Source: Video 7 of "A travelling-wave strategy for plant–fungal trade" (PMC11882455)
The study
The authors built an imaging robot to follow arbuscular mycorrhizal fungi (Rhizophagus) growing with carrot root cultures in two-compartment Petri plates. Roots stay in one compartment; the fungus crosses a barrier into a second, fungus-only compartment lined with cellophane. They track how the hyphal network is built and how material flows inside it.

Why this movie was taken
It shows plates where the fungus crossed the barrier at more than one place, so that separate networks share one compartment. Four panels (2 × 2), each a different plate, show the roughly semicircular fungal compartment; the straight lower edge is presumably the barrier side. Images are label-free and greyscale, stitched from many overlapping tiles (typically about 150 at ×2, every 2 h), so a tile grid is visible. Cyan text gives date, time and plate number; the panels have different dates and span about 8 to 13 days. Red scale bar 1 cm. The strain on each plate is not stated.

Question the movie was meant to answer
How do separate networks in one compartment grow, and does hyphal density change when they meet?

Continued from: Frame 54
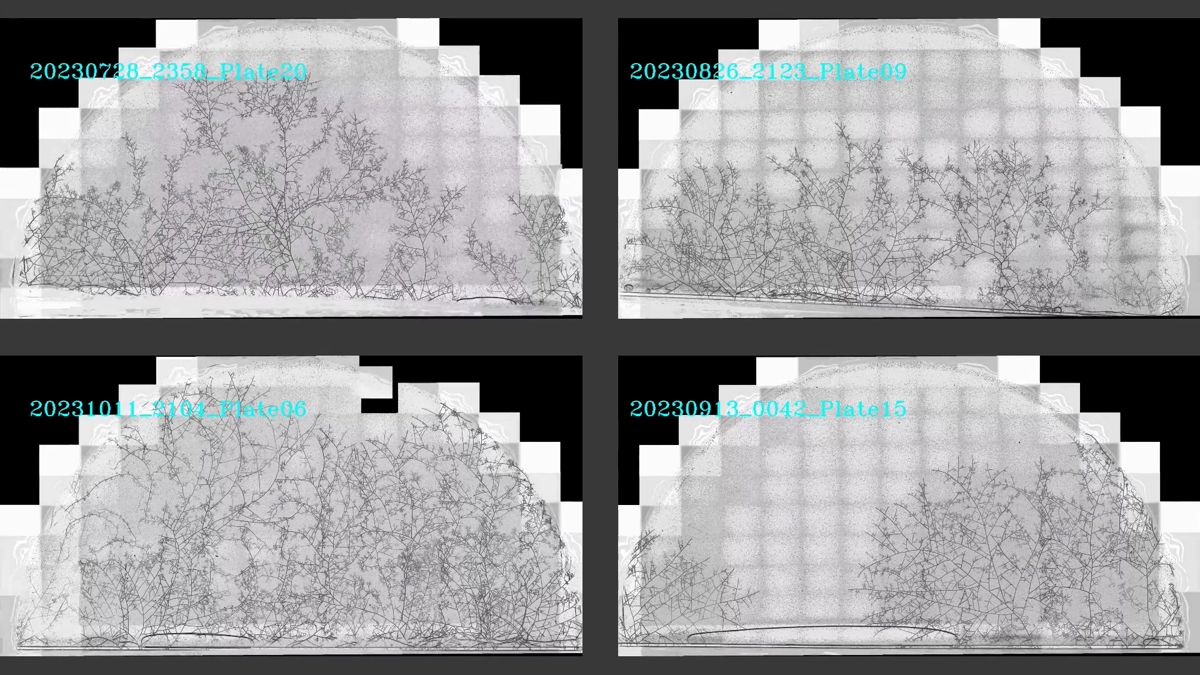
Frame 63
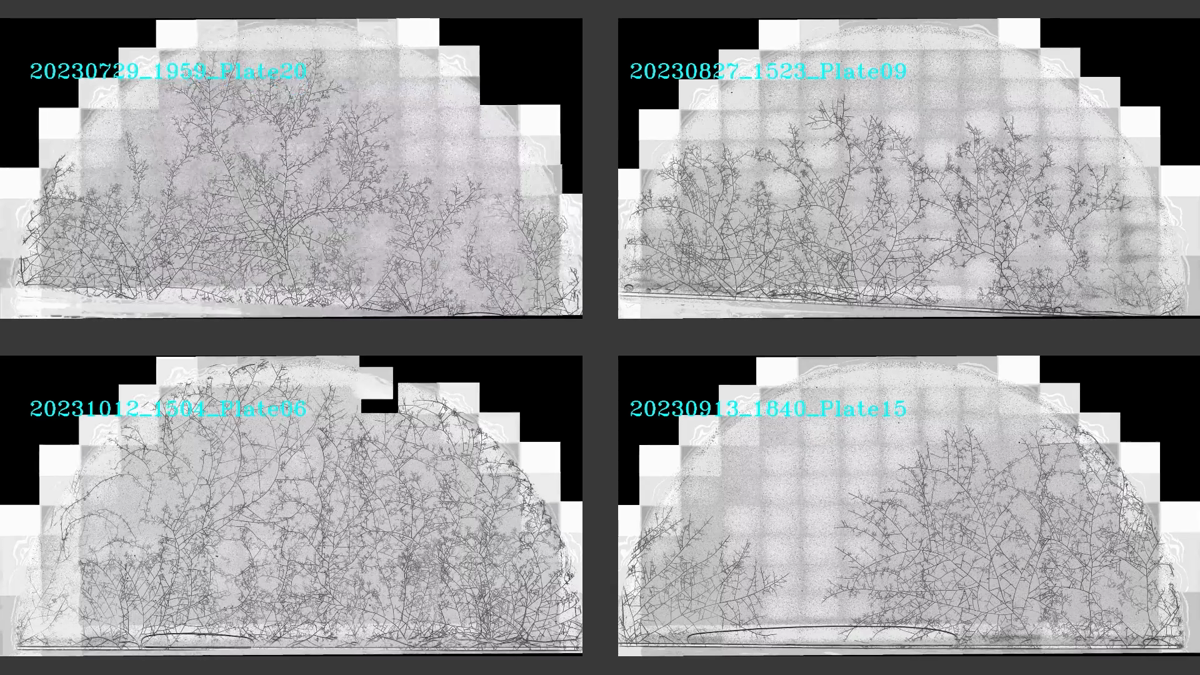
Plate15's two networks are still converging at full pace, so neither appears to sense and avoid the other at this distance. In 18 h, runner tips from both sides extended steadily along the barrier and cut the bare strip to less than half its earlier width, just under 1 cm. That is roughly 0.3–0.4 mm per hour per side, much as before. The main canopy also gained over half a centimetre toward the rim, so growth goes into free medium generally and is probably not directed at the neighbour. The tips have not met, so contact here is untested.

On Plate09, the tallest tips rose a few millimetres and the far colony spread toward its corner. Laterals of the middle and far colonies interdigitate well above the barrier, while the pocket they enclose below has not filled at all.

Plate06 adds a little at its rim-side tips, with no obvious thickening at its seams. On Plate20, the tree-like colonies and the crown's open flank gained about 0.4–0.6 cm in the first 16 h, while the crown's top, close to the rim, added only a few fine branches. Here too, free ground receives the growth; a late stitching shift hides any further change.

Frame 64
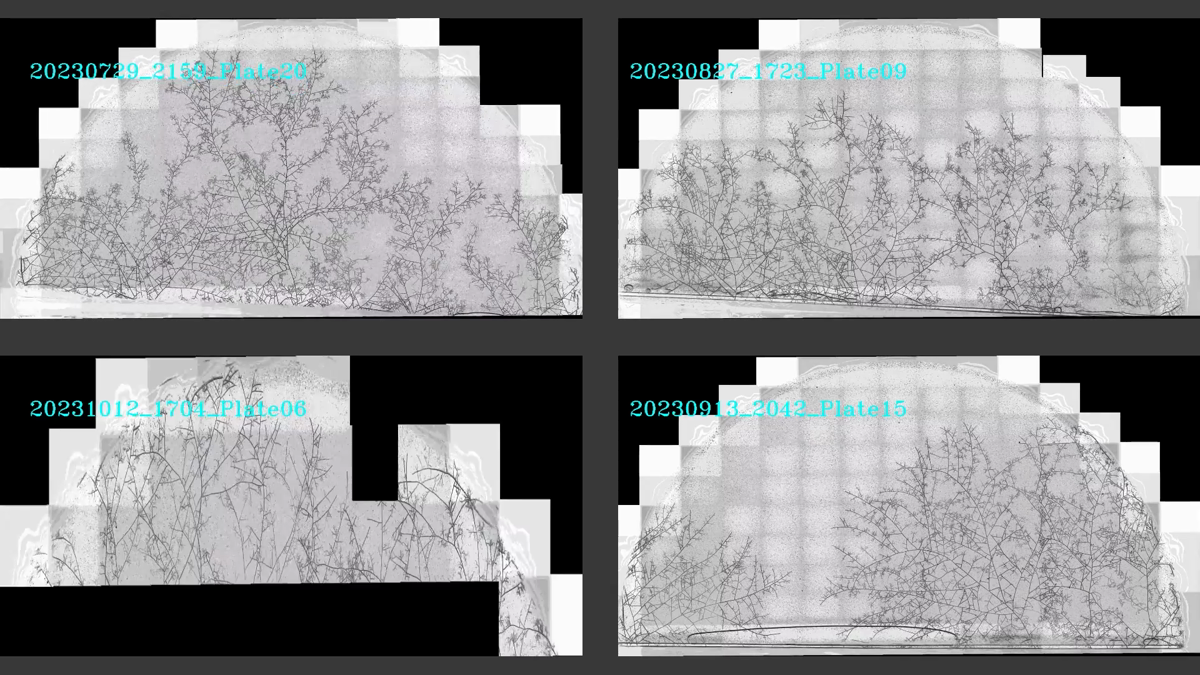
The networks made no resolvable advance in these two hours. On Plate15 the facing runner tips are still separated by a bare strip just under 1 cm wide. At their earlier 0.3–0.4 mm per hour, each side would add only about 0.6–0.8 mm, so this does not show that they are pausing before contact. Plate09 and Plate20 keep their branching and their bare pockets.

Plate06 has not lost hyphae: its barrier-side rows and some rim tiles are missing and the remainder is stretched, so the sparse, upright look is not dieback or a change in growth direction. What remains is the outer canopy, where long axes carry short side branches. This fits exploration ahead of infilling, though the stretch rules out judging density or progress. Near the rim, some stout hyphae arch along the edge, as they already did, so the wall probably redirects some tips as well as stopping others, a refinement of my earlier reading. Fusion at the seams remains unresolved.

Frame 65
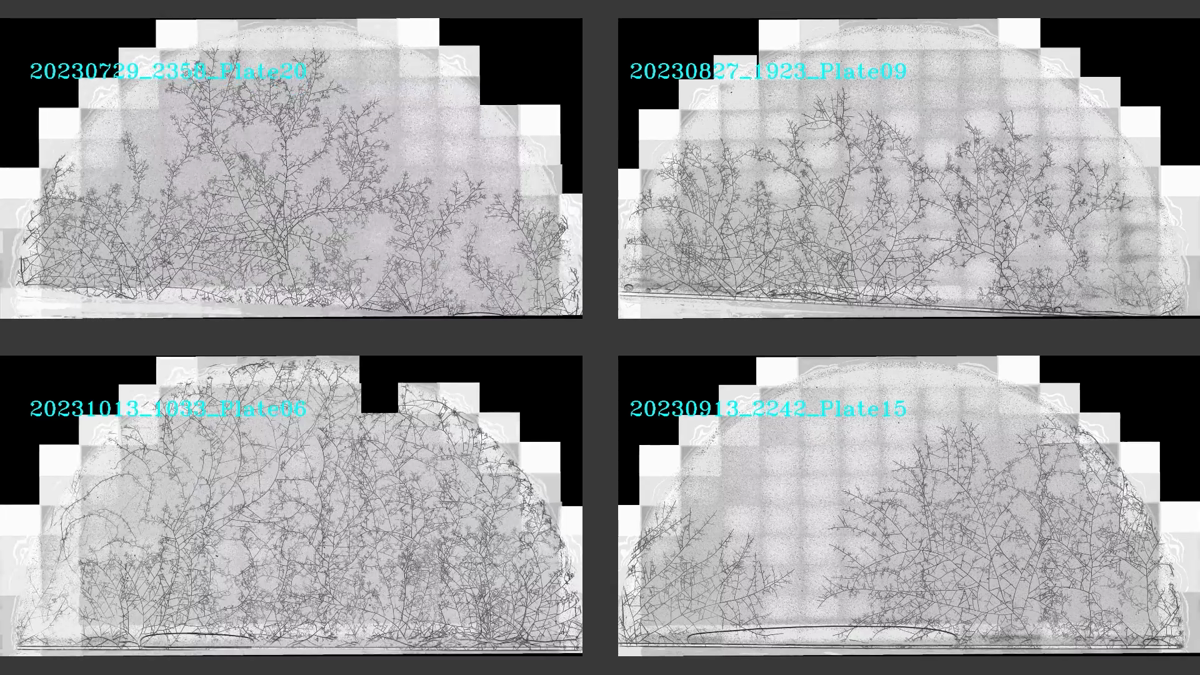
Plate06's colonies have now become a nearly continuous network, and the fungus there is filling in its outer canopy and the last ground at the rim. Over about 17.5 h (two on the other plates), tips in the central part of the canopy extended a few millimetres into a rim strip that was bare. Long axes below them gained fine side branches, so infilling is now following exploration there. Several stout hyphae bend along the wall and carry small tufts, supporting the idea that it redirects tips.

With the barrier rows restored, the former boundaries can no longer be picked out as a ridge or a bare strip. Density varies more with distance from the barrier, and the flank away from the densely filled corner remains more open. This fits branching limited by local hyphal density whichever colony arrives, but most of the basal mesh is older growth. Fusion remains unresolved.

Plate15's facing tips have closed slightly at most and still have not met; Plate20 and Plate09 show no resolvable advance.

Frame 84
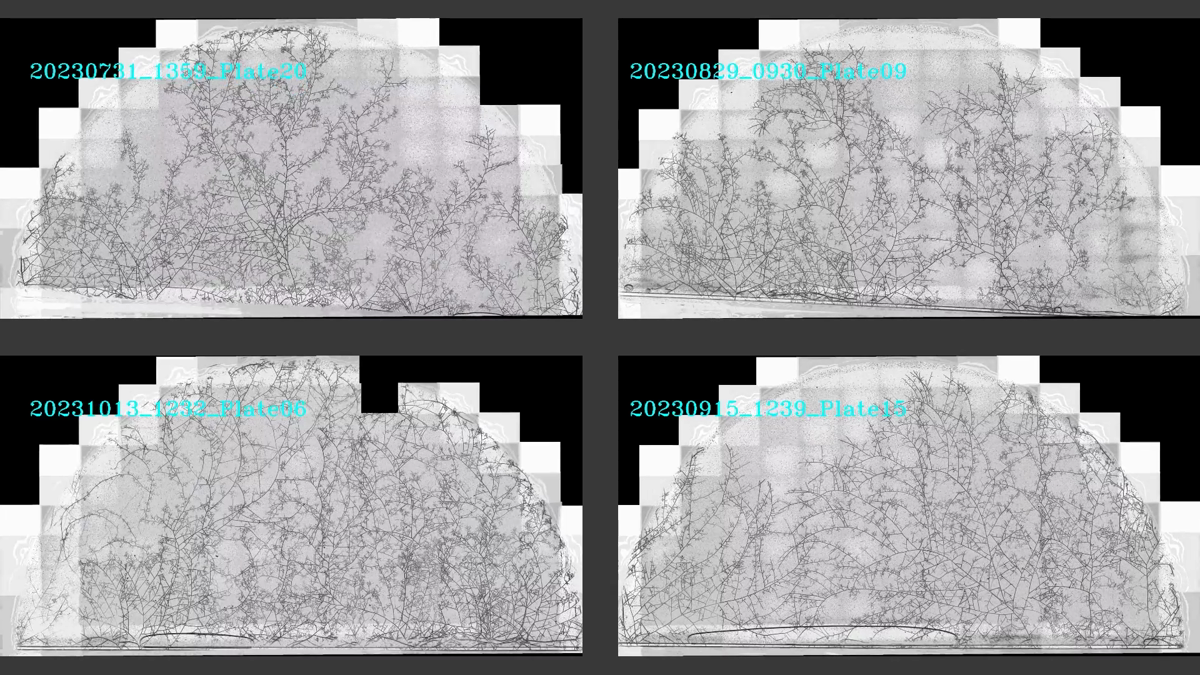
Plate15's two networks have now met, the clearest test of contact so far, and neither side stopped short or turned back. The facing tips met near the barrier about 10 h into this 38 h interval. The seam then closed progressively toward the rim as laterals crossed the remaining wedge, which is now bare only near the top. The joined zone has become a mesh about as dense as its flanks or slightly sparser, with no visible ridge. This supports branching set by local hyphal density, probably through nutrient depletion or crowding, whichever colony is present. Fusion remains unresolved.

Growth continues where medium is free: Plate15's tallest fronts and Plate09's upper tips each gained about 1.0–1.3 cm, near 0.3 mm per hour, and a side colony on Plate20 pushed about 1 cm into the open flank. Plate09's pockets beside the barrier stay open. Plate20's crown reached the rim and now spreads along it, again suggesting that the wall redirects tips, while its interior barely thickens.

Plate06's clock advanced only two hours and then stopped, so its unchanged network says nothing about growth.

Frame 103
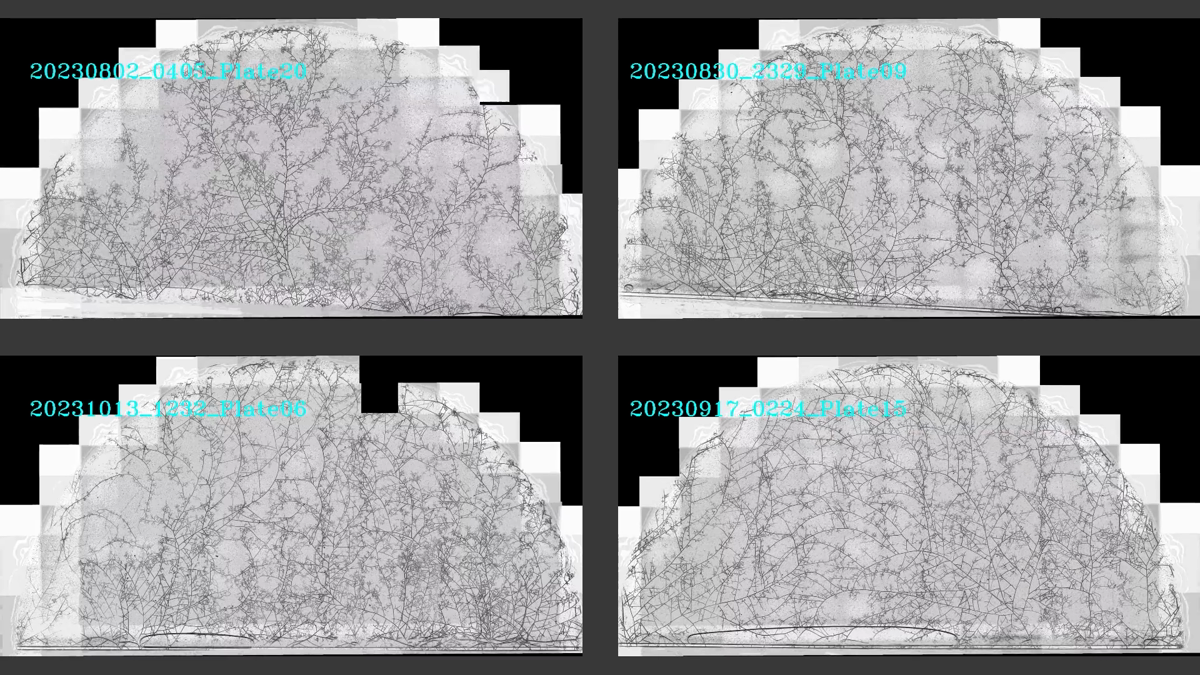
The fungus is now running out of free ground, and its remaining growth goes into the last open sectors. On Plate15, over about 38 h, tips steadily invaded the wedge left above the meeting zone and the flank beside it, gaining up to about 1 cm and reaching the rim. The two networks now form one canopy whose former boundary shows neither a ridge nor a bare strip. The older mesh below looks little denser, which again supports branching limited by local hyphal density, whoever the neighbour is; fusion remains unresolved.

Plate09's two tall fronts reached the rim zone, adding roughly half a centimetre, and their side branches narrowed the space between them. On Plate20, the crown gained little, while the side colony sent branches toward it and into open medium near the rim.

Bare pockets near the barrier persist on both plates, so free space alone does not guarantee infilling; local nutrient depletion or too few nearby tips could explain this. Plate06's clock remains stopped.

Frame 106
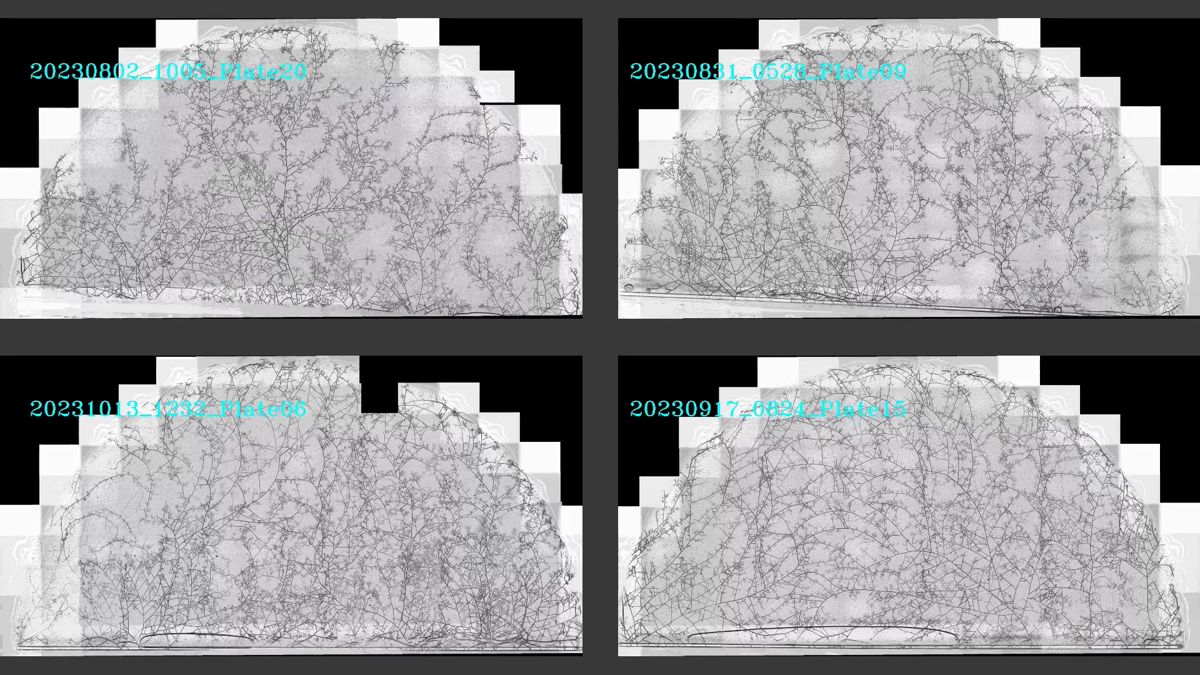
Growth is now confined to the last open sectors near the rim, but there the tips still run at close to their earlier pace. On Plate09, the fine tips of an arching branch between the two tall fronts gained about 3 mm in 6 h. On Plate15, the foremost hypha beside the closing wedge gained about 2 mm toward the rim. On Plate20, a lone runner between the crown and the side colony advanced about 1.5 mm, roughly 0.25 mm per hour. Elsewhere, fronts that have reached the rim or occupied ground show no resolvable advance. Extension therefore stops place by place as free medium runs out, rather than everywhere at once as a failing carbon supply would predict.

Slower filling of Plate20's and Plate09's rounded pockets must then have a local cause, perhaps nutrient depletion or too few nearby tips. The hyphae already laid down persist, with no visible dieback of trunks or of branches across the meeting zones.

Plate15's joined canopy still shows neither a ridge nor a bare strip at its former boundary. Streaming and trade with the root probably continue through this standing network, but neither flow nor fusion can be resolved here. Plate06's clock remains stopped, so it adds no evidence.

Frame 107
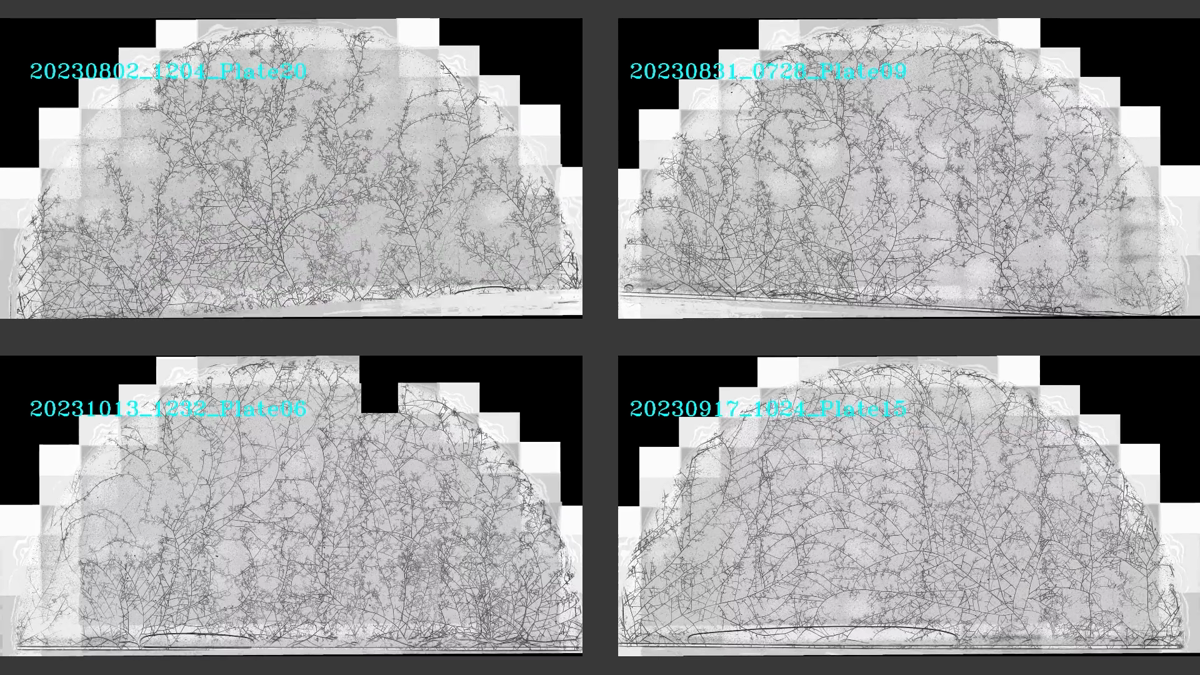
The networks add almost nothing resolvable over these two hours, although a few tips are still moving. On Plate09, the arching branch near the rim gained well under 1 mm to about 1 mm, as expected for tips running freely; Plate15's former boundary and canopy look the same. The rounded pockets and broad fronts keep their outlines, so growth stays limited to the last open rim sectors.

On Plate20 the mosaic has been re-stitched at a tilt, so the corner colony's apparent rise is not growth: its trunks, forks and side branches keep the same pattern, and the rounded bare pocket beside it is still open. The re-stitch also brings back the arc of hyphae lining the rim beside the side colony, which is older growth and not a new front. With the barrier edge back in view there, the neighbouring tree-like colonies can be followed down to separate bases along it, which fits separate entries, though links on the root side remain hidden.

No hyphae visibly die back at the former boundaries, so the shared mesh persists; fusion and internal flow remain unresolved. Plate06's clock is still stopped.

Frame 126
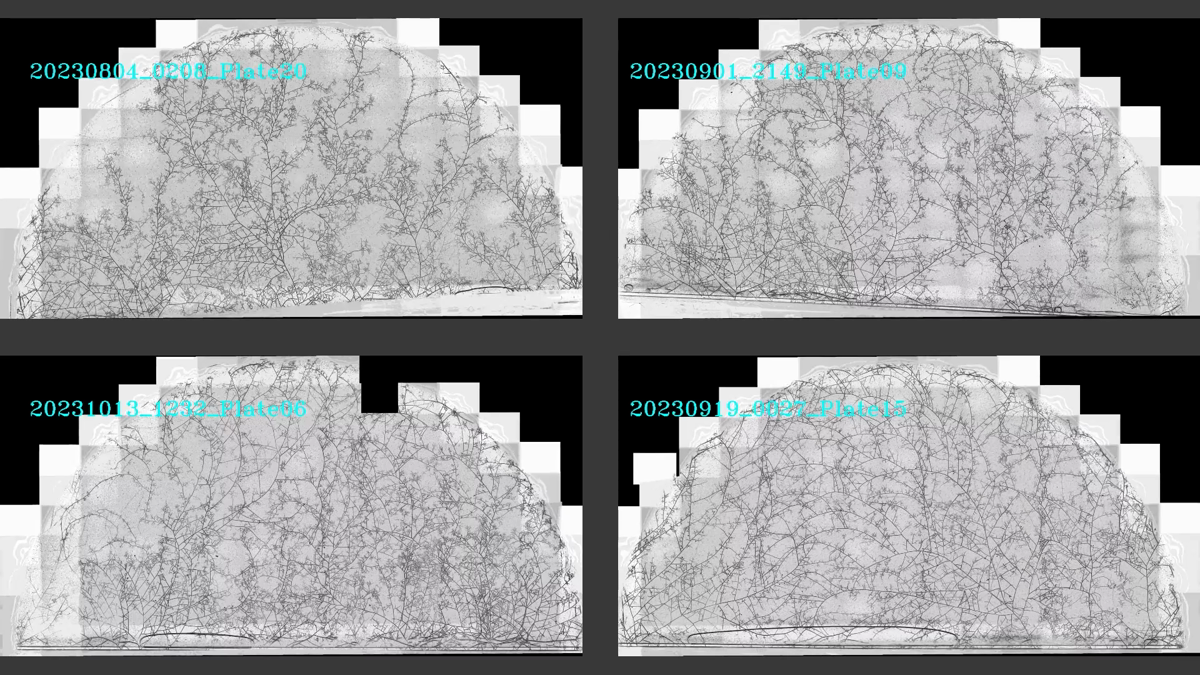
Most of the fungus has now settled into a nearly stationary, saturated state, and the exceptions show why. Over about 38 h, no broad front advances. Yet on Plate20 the lone runner between crown and side colony gained about 1.2 cm, roughly 0.3 mm per hour: it climbed to the rim, bent along it and now heads for the crown. On Plate09, arching branches near the rim advanced about 0.7 cm in the first 16 h or so, then ended as they reached neighbouring hyphae. Plate15's last bare rim also filled early on. Tips with free medium thus keep their full pace and stop where ground is taken, so space or local nutrients limit growth more than carbon supply does.

The trunks and meshes persist without visible dieback, and the former boundaries on Plate09 and Plate15 show no late ridge or withdrawal. The larger rounded pockets on Plate20 and Plate09 also stay open, apart from a faint thin hypha entering one on Plate09. Depleted phosphate or few active tips nearby could explain this.

On Plate09, small dark round bodies have appeared along older branches, mainly in the colony nearest the corner. They are probably young spores or spore clusters, which would mean that carbon is now going into storage. Fusion cannot be resolved, and Plate06's clock remains stopped.

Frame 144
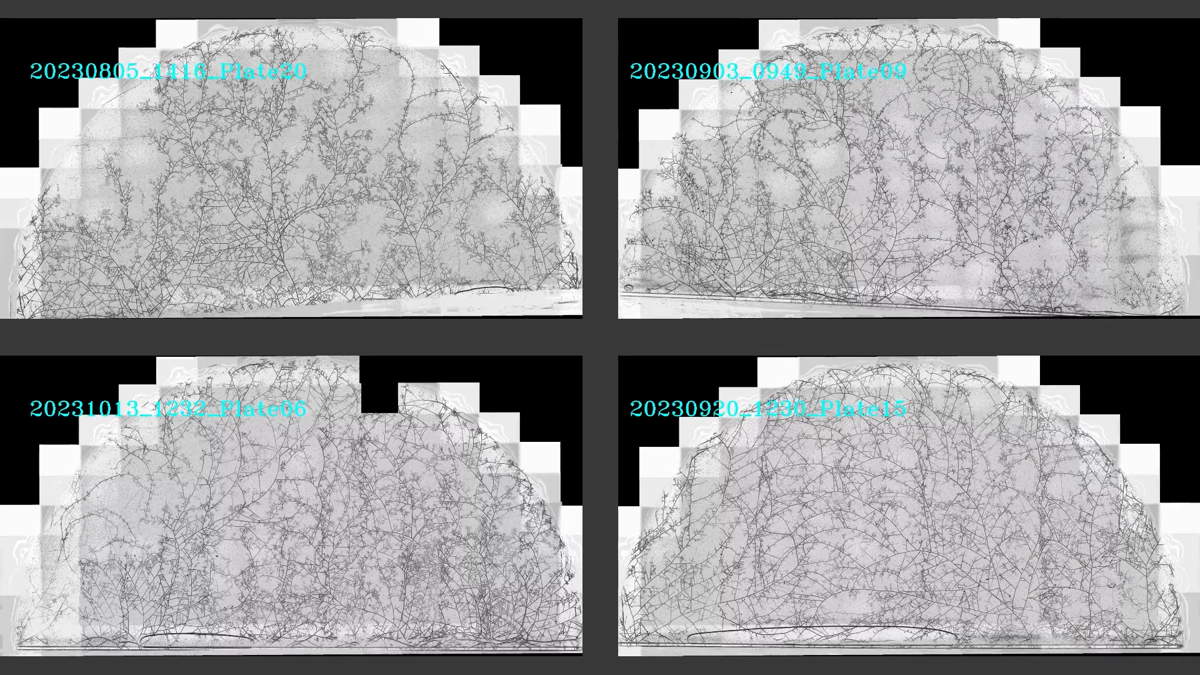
The last free-running tip on Plate20 has now met its neighbour. About 12 h into this 36 h interval, the runner that had bent along the rim covered its final 0.4–0.5 cm, at nearly 0.4 mm per hour, and its extension ended at an outer branch of the crown. A fine hypha from the crown then grew across the space behind and reached the runner's shaft, making a second bridge. The approach shows no slowing or turning away, and growth stopping on a hypha would fit fusion, though simple crossing cannot be excluded.

Elsewhere no front on Plate20, Plate09 or Plate15 clearly advances, although free tips would have gained about a centimetre. The hyphae that appear along one flank of Plate15's rim come back with a restored image tile and are not a late burst of growth. Meeting zones neither thicken into a ridge nor thin out, and the rounded pockets stay largely open.

The dark round bodies on Plate09 roughly doubled in number, while hardly any appear on Plate15 and none can be found on Plate20. If they are spores, Plate09's fungus is shifting carbon from exploration to storage and dispersal. Single spores are near the limit of this view, so their identity is a guess. Plate06's clock remains stopped.

